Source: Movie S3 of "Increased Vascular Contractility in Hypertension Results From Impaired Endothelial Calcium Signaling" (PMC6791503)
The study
The authors compare small mesenteric arteries from spontaneously hypertensive rats (SHR) and normotensive Wistar Kyoto (WKY) rats, measuring contraction and endothelial calcium in arteries cut open and pinned flat.

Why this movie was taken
It is part of the description of basal calcium activity, with no drug or mechanical stimulus. Endothelial cells are loaded with the dye Cal-520/AM (brighter when calcium rises); the underlying smooth muscle is not significantly loaded. Widefield, x100 objective, acquired at 20 Hz. Top left: raw fluorescence. Top middle: the same data as pseudocoloured fractional change (labelled F/F0). Top right: automatically detected calcium events (white) with circular ROIs at initiation sites; a yellow asterisk is not explained. Bottom: traces from the ROIs, colour-matched. Clock 0.00 to 59.95 s. Scale bar 20 µm; trace scale 0.25 ΔF/F0, 5 s.

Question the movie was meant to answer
Does calcium change in the unstimulated endothelium, and if so where, when and how far does each change extend?

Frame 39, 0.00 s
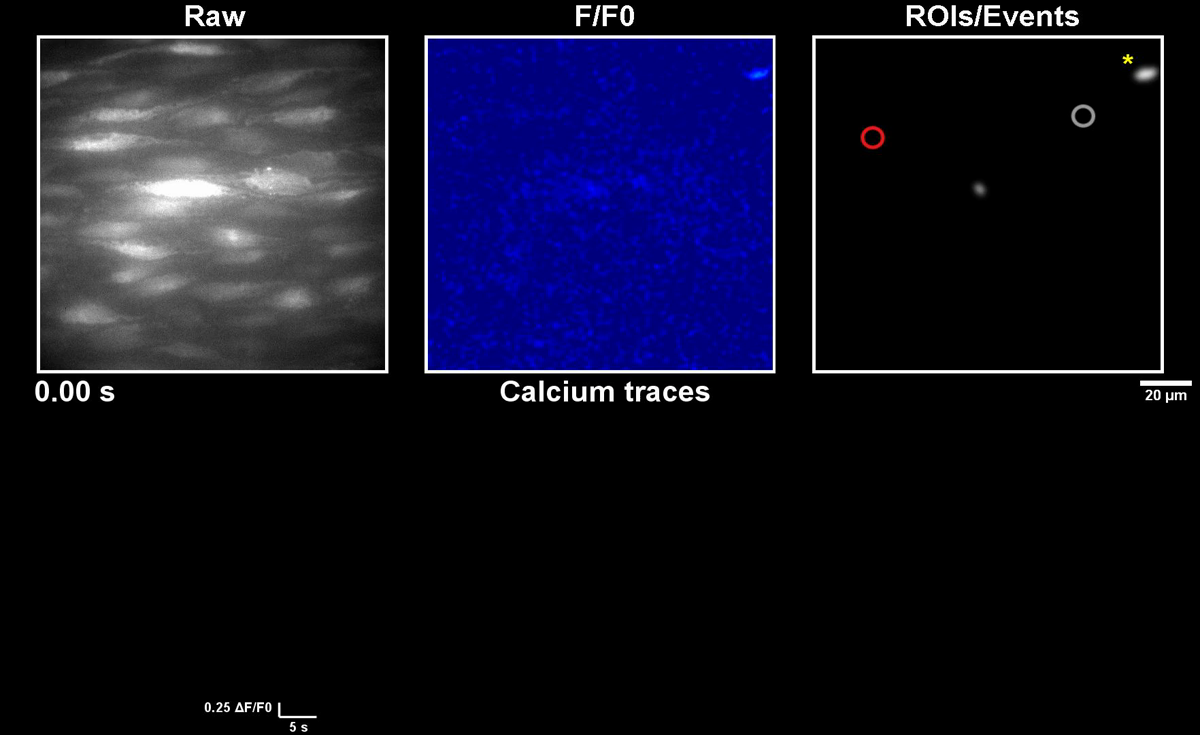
The endothelium, here from a hypertensive rat as the title card states, is a single layer of cells lining the artery, opened flat, with the elongated cells lying parallel, probably along the former direction of blood flow. In resistance arteries generally, these cells keep cytosolic calcium low. Brief openings of IP3 receptors on the endoplasmic reticulum, or of plasma-membrane channels such as TRPV4, raise it locally, and pumps then clear it. Such rises can activate eNOS and calcium-activated potassium channels, which relax the underlying smooth muscle. With no agonist, flow or stretch applied, the recording asks whether this signalling runs by itself, and whether each rise stays local, fills a cell or reaches its neighbours.

At the start the sheet is mostly quiet: Cal-520 is near baseline almost everywhere. The large differences in raw brightness between cells probably reflect dye loading and cell thickness more than calcium; F/F0 cannot settle this, since it removes any constant difference whatever its cause. One patch near the edge of the field, under 10 µm long and smaller than a cell, is already raised and detected as an event, so its onset was missed. A fainter detection lies over the brightest cell, where F/F0 barely exceeds noise, so a real calcium rise there is uncertain. Neither marked initiation site is visibly active yet. One frame cannot distinguish release from entry.

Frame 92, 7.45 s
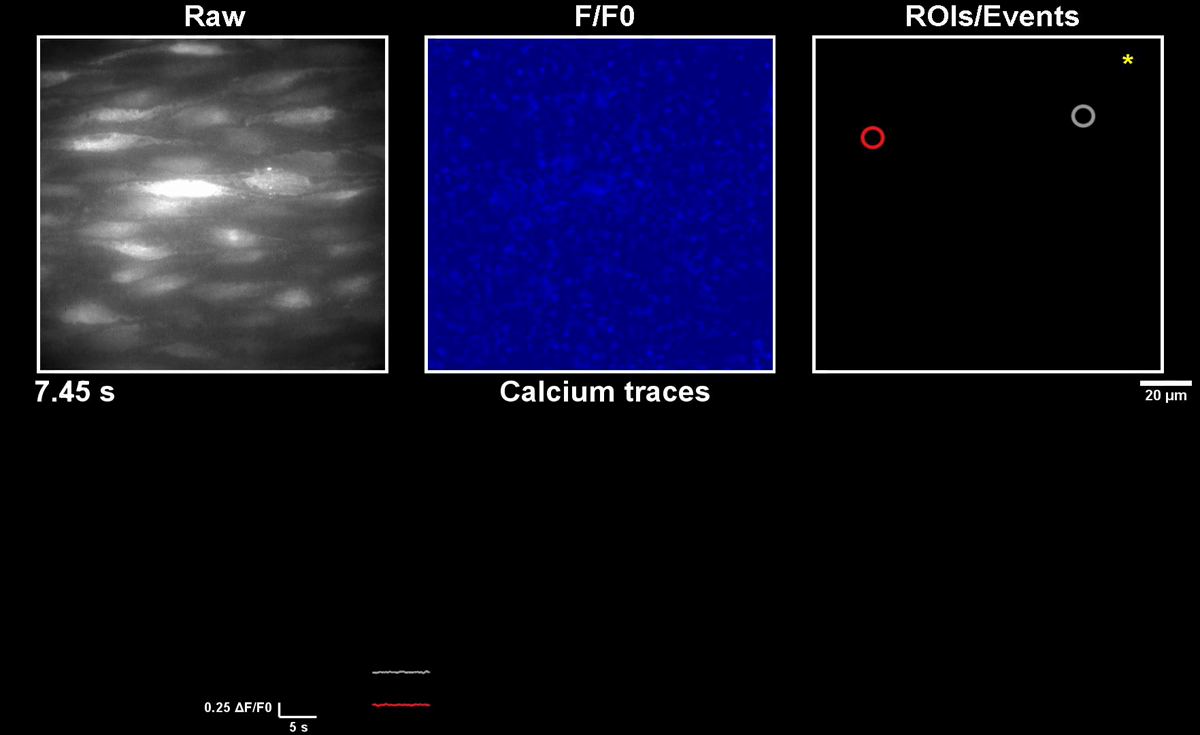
The endothelium signals repeatedly from one fixed place while the rest of the sheet rests. The patch already raised at the start peaks at about 0.4 s and is back near baseline by 1.10 s. At about 3.4 s calcium rises again at the same spot, peaks near 3.9 s and has cleared by 4.7 s. Each rise spreads at most about 15 µm along the cell axis, with no spread into visible neighbours, although its far end reaches the field edge.

Recurrence at one spot probably means a fixed cluster of channels that opens, closes and recovers within seconds, with pumps and buffers removing calcium before it can recruit release across the cell. In rat mesenteric endothelium, IP3 receptor inhibitors nearly abolish such basal events, while removing external calcium or blocking TRPV channels does not reduce them significantly (PMC6341391). Store release is therefore the likelier source, but nothing in this recording separates it from entry.

Both marked initiation sites have flat traces, so they have not fired yet. The weak detection over the brightest cell flickers on several times until 5.20 s, but F/F0 there only drifts smoothly downward, as bleaching of a heavily loaded cell would make it do, so it is probably not calcium signalling. A pinpoint flash at 5.95 s, undetected as an event and present in one frame only, is probably noise.

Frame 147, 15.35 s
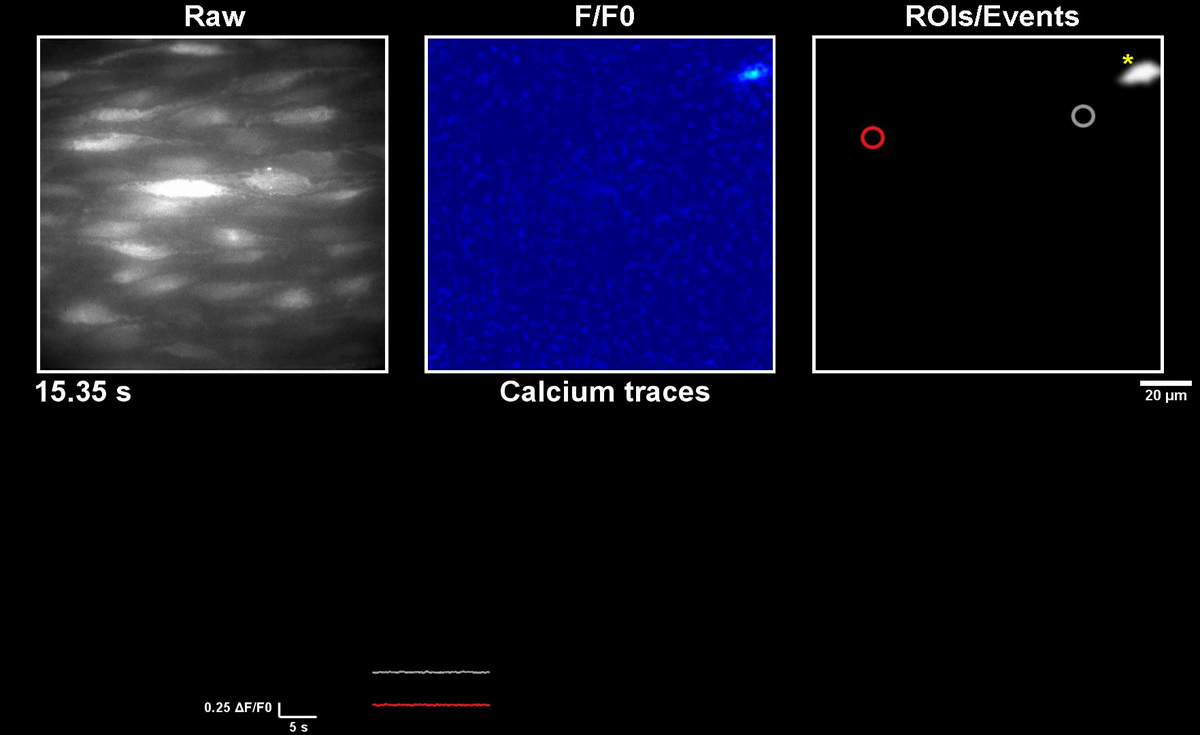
The same small region of endothelium keeps releasing or admitting calcium, while the rest of the visible sheet stays at rest. Three full events occur here: Cal-520 starts to rise at about 7.7 s, between 11.0 and 11.5 s, and at about 14.7 s. The first two clear by about 8.8 and 12.6 s; the third is at its height at 15.35 s. A site that clears within 1.1 to 1.5 s and refires about 3.4 to 4.3 s after its previous onset has probably not exhausted its calcium supply. Its interval may reflect recovery of the channels from inactivation or, if IP3 receptors are involved, steady low-level IP3 production.

The detected signal spans roughly 15 µm, lengthwise along the cell axis and out to the edge of the field, and its outline and height differ slightly between events, so perhaps neighbouring channels join in to varying degrees. The event near 11.6 s is the strongest of the three.

The asterisk lies about 7 µm from this repeating site and may mark it, but it has no trace. Both sites with traces remain silent.

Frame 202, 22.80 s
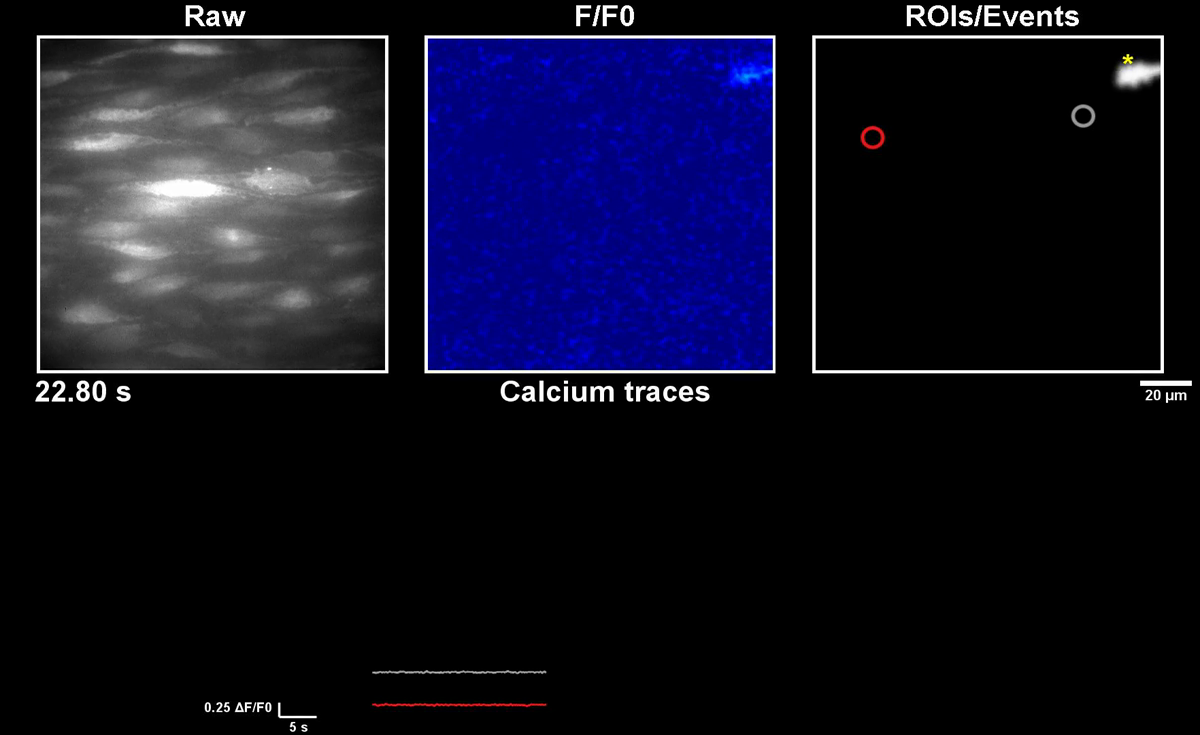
The same endothelial microdomain keeps firing with a fairly regular rhythm. The event at its height at 15.35 s clears by about 16.2 s. The next starts at about 18.7 s, peaks at 19.20 s as one of the strongest so far and takes until about 20.6 s to clear; another starts at about 22.0 s and peaks near 22.4 s. The onsets from 3.4 s onward are thus 3.3 to 4.3 s apart. Such regularity would fit a channel cluster with a recovery period after each opening, such as calcium-dependent inhibition of IP3 receptors, better than purely random openings. The site was sampled often enough that no event of this length could have been missed between them.

The signal at 22.80 s is weaker and more diffuse than at 22.4 s because the event is already in its late phase, with channels probably closing while calcium spreads along the cell axis, out to the field edge, and is cleared.

The rest of the visible sheet stays quiet and both traces remain flat, so this site's activity is not visibly recruiting other cells.

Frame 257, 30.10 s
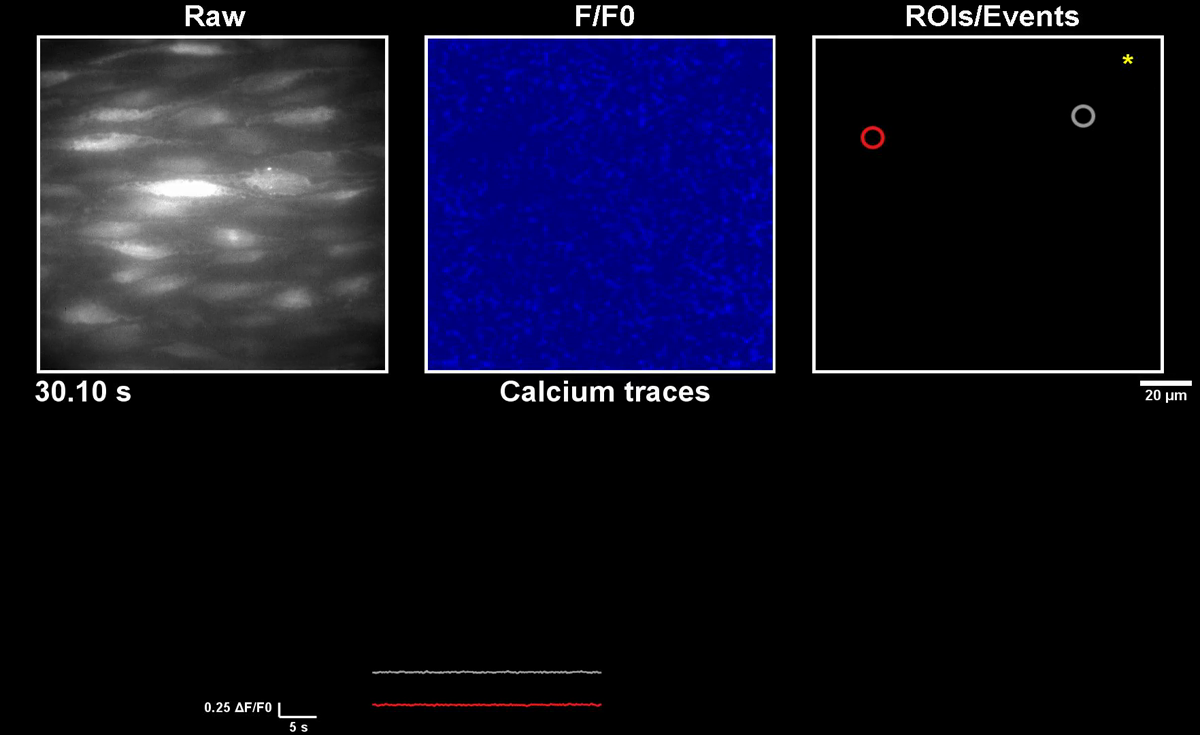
The repeating microdomain produces one full-sized rise in this interval and is at rest again by 30.10 s. Cal-520 returns to baseline there by about 23.4 s, starts up again at about 25.2 s, peaks between 25.8 and 26.0 s over roughly 15 µm and has cleared by about 26.8 s. The peak is close to that of earlier events. The faint, diffuse signal near 26.55 s, with only a few micrometres still detected, is the fading tail of this event, so each opening so far has moved a similar amount of calcium and no weakening of the site is shown.

That onset, about 3.2 s after the previous one, fits the established rhythm. The next one does not come: at 30.10 s the site has been quiet for nearly 5 s since its last onset, longer than any interval so far. Recovery may have slowed, or a cluster that has recovered may still have to wait for a chance opening to set it off.

Slight F/F0 mottling near the opposite corner on the same side at 23.95 and 25.10 s was not detected and is probably noise. Both traces stay flat: after half a minute, neither marked site has fired.

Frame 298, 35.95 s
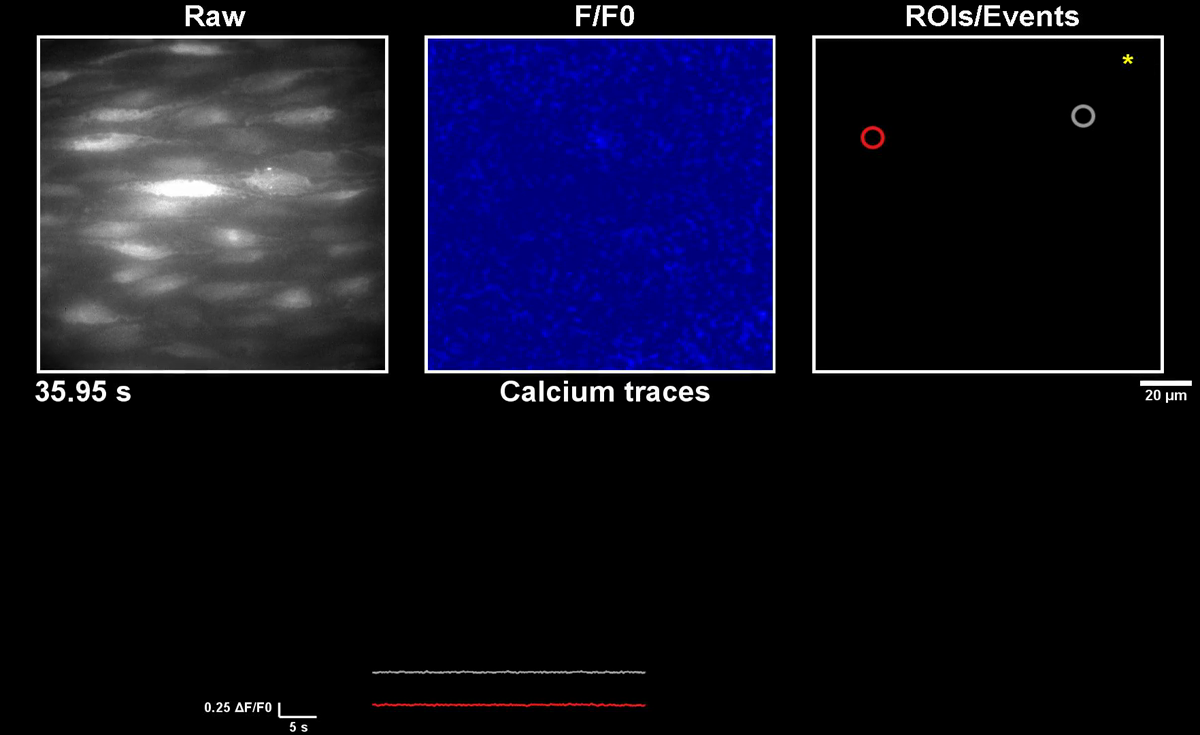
The repeating microdomain fires again after its longest pause yet, but more weakly. Calcium starts to rise there at about 30.95 s, some 5.7 s after the previous onset, peaks near 31.5 s at roughly two thirds of the usual height and has cleared by about 32.4 s. A further event starts at about 34.4 s and peaks near 34.75 s at only about half the usual height, clearing by about 35.7 s. The rhythm has loosened and two openings in a row are small. Fewer channels may have opened, or the local store may have been less full, although the longer pause before the first should have given it more time to refill.

Each event passes through the same phases. At 31.05 s Cal-520 is only beginning to rise in a compact spot; at 32.00 s it is weak and scattered, with a remnant near the field edge, as expected once channels close and calcium diffuses away while pumps lower the peak. The signal at 35.00 s is likewise already a fading phase.

A faint patch then appears mid-sheet from about 35.6 s, away from both marked sites. It is still undetected at 35.95 s and may be noise or the start of a new event. Both traces remain flat.

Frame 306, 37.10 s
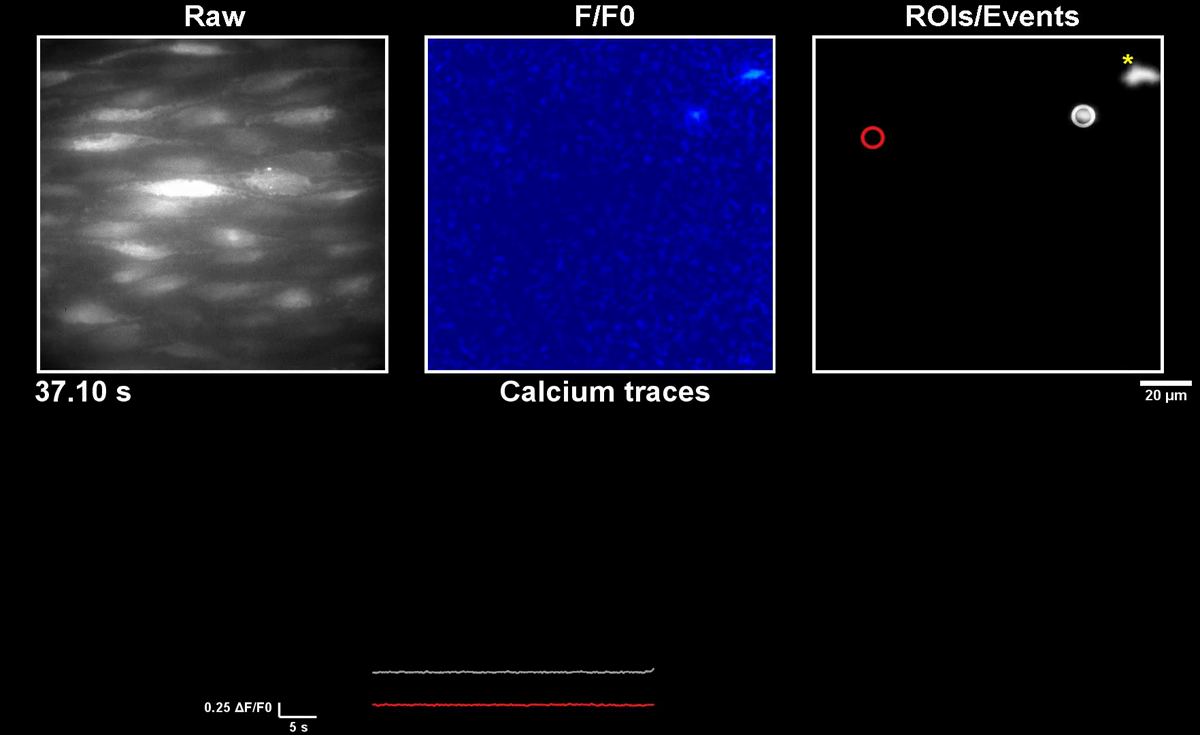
A second endothelial site becomes active: the ROI nearest the repeating microdomain fires for the first time, and its trace turns upward. Calcium starts up at the repeating site at about 36.5 s, then at the ROI between 36.7 and 36.95 s, where Cal-520 is still brightening at 37.10 s. The new rise is compact, under 10 µm across, probably the opening of another small channel cluster.

The sites lie roughly 25 µm apart, probably in different cells, with no visible signal bridging them. Buffered calcium would probably diffuse too slowly to link them in this time. A faster messenger such as IP3 through gap junctions is conceivable, but ten earlier and mostly stronger firings left this ROI silent, so coincidence is at least as likely.

The repeating site fires only about 2 s after the onset of its weak previous event, and more strongly, which further loosens its rhythm. The mid-sheet patch was briefly detected at 36.00 s and nearly gone by 36.30 s, so it was probably a small, failed local release rather than noise. The other ROI's trace remains flat, but a very faint haze appears beside it from about 37.0 s, too weak to be detected and perhaps the start of another release.

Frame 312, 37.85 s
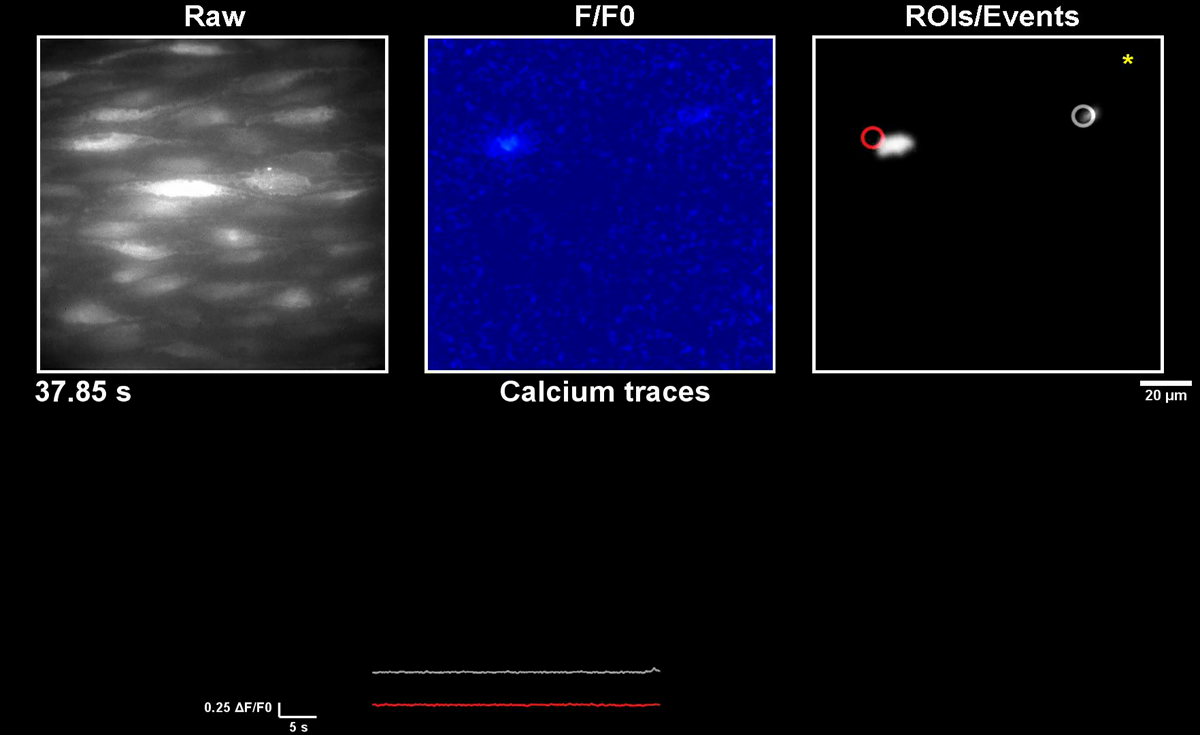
A third endothelial microdomain, beside the so far silent ROI, now clearly signals while the two earlier sites recover. The faint haze seen there at about 37.0 s doubles roughly every 0.28 s and is detected from 37.60 s; by 37.85 s the signal spans roughly 15 µm along the cell axis. A rise that grows in proportion to itself probably reflects calcium opening neighbouring channels, each adding to the stimulus for the next. The rise starts several micrometres from the ROI and only now reaches its edge, so that trace is still nearly flat.

The other ROI's signal peaks by about 37.35 s, turns from compact to diffuse and fades, leaving a small bump in its trace, as expected when channels close and calcium is diluted and pumped away. The repeating site is back near baseline by about 37.6 s.

The new site lies about 75 µm from the second and its first haze appears within about 0.2 s of the second site's onset. A calcium wave cannot plausibly cross that distance in that time, and the cells between stay dark. Coincidence is therefore likely, although a shared fast trigger remains possible.

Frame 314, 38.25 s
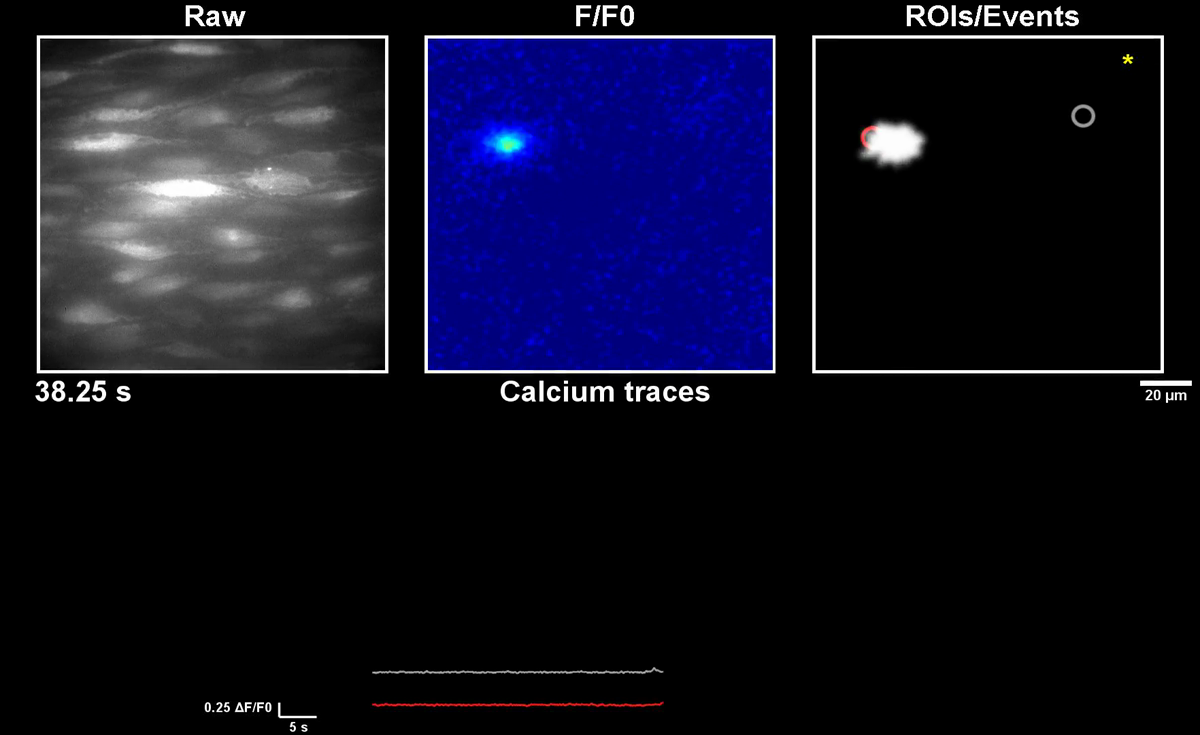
The third microdomain continues a self-amplifying release without any visible change of gear. Cal-520 keeps doubling about every 0.28 s, as it has since its first haze at about 37.0 s, so the steep look of the climb between 38.00 and 38.25 s is what steady exponential growth produces, not a second phase. Meanwhile the detected area grows from roughly 15 to 25 µm along the cell axis. Growth proportional to the calcium already present suggests calcium-induced opening of neighbouring channels, as IP3 receptor clusters do in other cells, although a burst of entry with similar feedback could look the same.

The peak brightens in place instead of travelling, and the region above half of the peak stays near 13 by 9 µm, so calcium is probably spreading outward from a fixed source, not moving as a wave with an advancing crest. The detected area covers much of one loaded cell's visible length. It is also wider than that cell's bright body, but out-of-focus light could account for this, so spread into a neighbour is not shown.

The ROI is now partly covered and its trace begins to rise, understating the peak beside it. The second site has dropped below detection by 38.00 s, and cells between the two stay quiet.

